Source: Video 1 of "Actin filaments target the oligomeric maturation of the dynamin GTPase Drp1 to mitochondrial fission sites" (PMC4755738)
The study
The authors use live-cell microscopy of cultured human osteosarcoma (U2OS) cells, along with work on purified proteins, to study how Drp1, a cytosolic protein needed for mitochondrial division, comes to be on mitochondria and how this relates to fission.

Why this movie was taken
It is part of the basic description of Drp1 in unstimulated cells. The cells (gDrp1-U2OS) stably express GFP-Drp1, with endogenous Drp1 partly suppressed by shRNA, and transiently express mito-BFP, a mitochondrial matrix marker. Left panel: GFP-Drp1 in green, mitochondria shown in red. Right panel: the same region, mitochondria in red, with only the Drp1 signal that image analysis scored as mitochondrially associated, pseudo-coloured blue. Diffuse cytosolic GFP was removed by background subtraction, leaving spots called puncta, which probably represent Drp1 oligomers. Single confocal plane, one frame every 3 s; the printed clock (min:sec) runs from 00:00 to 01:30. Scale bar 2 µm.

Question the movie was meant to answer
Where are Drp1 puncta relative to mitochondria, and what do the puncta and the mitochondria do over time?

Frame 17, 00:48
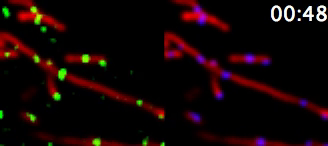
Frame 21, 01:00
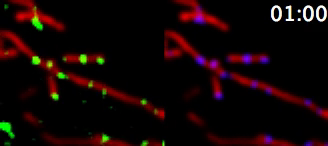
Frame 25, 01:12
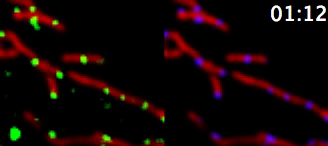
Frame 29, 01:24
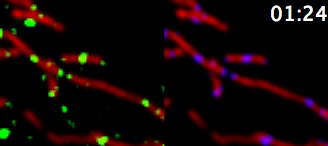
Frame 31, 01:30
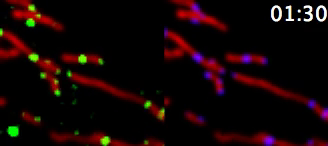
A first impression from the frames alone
Drp1 reappears on the bare end, and the pair almost bridges a stable matrix gap. Drp1 is seen only on the branch-side end at 01:09–01:12. A faint signal appears on the downstream end at 01:15, and two bright puncta almost touch across the gap at 01:18, while the matrix ends stay roughly 0.8–0.9 µm apart. Both puncta dim at 01:21. Drp1 therefore lies beyond the visible matrix. Inference: it may decorate matrix-poor membrane, including a residual outer-membrane link whose final cut comes later, or it may be recruited afresh to the curved new ends. If a link remained, matrix separation would precede true division by many seconds.

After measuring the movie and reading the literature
Division protein flickers on freshly cut mitochondrial ends
In one dividing mitochondrion, the division protein Drp1 vanished from a new end and came back within seconds, much as it does at some uncut ends nearby, so it is no clear sign that the two halves were still joined.

The test that would settle this, an outer-membrane marker in the same cell, does not exist for this movie. What follows is one event, with comparison to others.

Seen. As the mitochondrion splits beside its branch point, the matrix gap opens to 0.94 µm by frame 24 and then stays at 0.85-1.03 µm. The downstream end, which carried Drp1 at 01:06, is bare at 01:12, faint at 01:15 and bright at 01:18 opposite a partner punctum. The two come within about 0.5 µm, with a dip between them, and Drp1 remains on the downstream end to the last frame. The first reader's observation stands, except that this is loss and return.

Evidence that no link is needed. Two of three tips that did not divide also lose and regain Drp1; the third does not. In two of two events with the outer membrane labelled (Videos 7 and 8), its signal between the ends drops to about background after separation, while the same measurement detects the neck beforehand, and Drp1 still gains or returns on one end. In Video 2 one new end brightens without the other falling overall. A strict loss and return is seen in only one of five opened movies, a gain or return in three of five.

Evidence the other way. Drp1 at the new ends lies further out from the matrix edge than at two control tips, by 0.15 µm and 0.34 µm in the medians. That is small for a confocal microscope and the frames are not independent, but it points towards Drp1 beyond the matrix. The steady gap also differs from the Tom20 events, which move apart, and a very thin tube could be missed there. The nearby short mitochondrion loses Drp1 at both ends in almost the same frames, so a focus change may explain part of the bare interval.

The source paper already reports Drp1 left on both ends in 70% and one end in 30% of 20 events, and its figures show a close pair across a gap and an end that gains Drp1 late. A later U2OS study finds Drp1 shared between daughter tips. What remains undescribed is the seconds-scale loss and return in this event.

Inferred, not shown: turnover or focus change at free tips, about 80%; a lasting outer-membrane link, about 10%. Cause, and when the outer membrane was cut, are untested. The delayed-division reading is neither supported nor excluded.

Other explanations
1. Residual outer-membrane link, final cut later: about 10%. For: stable gap, axial close pair at frames 27-28, and the outward Drp1 offset. Against: no link visible in 2 of 2 Tom20 events, though a thin tube could be too dim; the paper finds similar fission rates with either marker, which cannot exclude a lag of seconds. Untested in this cell.

2. Focus or display dropout explains the bare frames 24-26: not exclusive with the favoured account, about 40% that it contributes. For: both ends of the nearby short mitochondrion are dark in nearly the same frames (22-26 and 23-26); single plane and rolling-ball subtraction with 0.304 µm radius. Against: that mitochondrion's central punctum and the whole-frame green stay up.

3. Passing cytosolic or other-organelle Drp1: about 10%. About 51% of all puncta are off mitochondria. Against: signal stays at the end for 5 of 5 frames.

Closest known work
Nearest: PMC4755738 (source, opened), Drp1 on one or both new ends, including a close pair across a gap. Left as new: only the second-by-second loss and return in one event, undescribed in its text.

PMC13364638 (opened, passages): U2OS mEGFP-DRP1 splits about equally onto both daughter tips and keeps rotating there; persistence and curvature account the same, loss and return not seen in passages read.

PMC6286342 (opened, passages): Drp1 scaffolds split or stay intact after cutting in vitro; cites Drp1 at both ends of a highly constricted tube, precedent for the link idea.

PMC5472732 (opened, passages): inner-compartment constriction independent of outer membrane, in neurons, before division.

PMC10998583 (opened, passages): outer-membrane-only tubules void of matrix; different setting.

PMC10052876 (opened, passages): SLC25A46 foci on daughter tips, near DRP1.

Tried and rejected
First arrival on a bare end: rejected, Drp1 was there at frame 23. Matrix return during the close approach: none. My earlier statement that the offsets simply overlap control tips was too generous: ranges overlap but medians differ significantly. My earlier statement that the branch tip nearly vanished at frame 7 is withdrawn: the box sum fell tenfold but its peak stayed at 159. Separation at frame 31 (1.18 µm) picked a side-branch punctum and was discarded. Panels correlate at only 0.80 at the 164 px offset, so sub-pixel registration is not claimed.

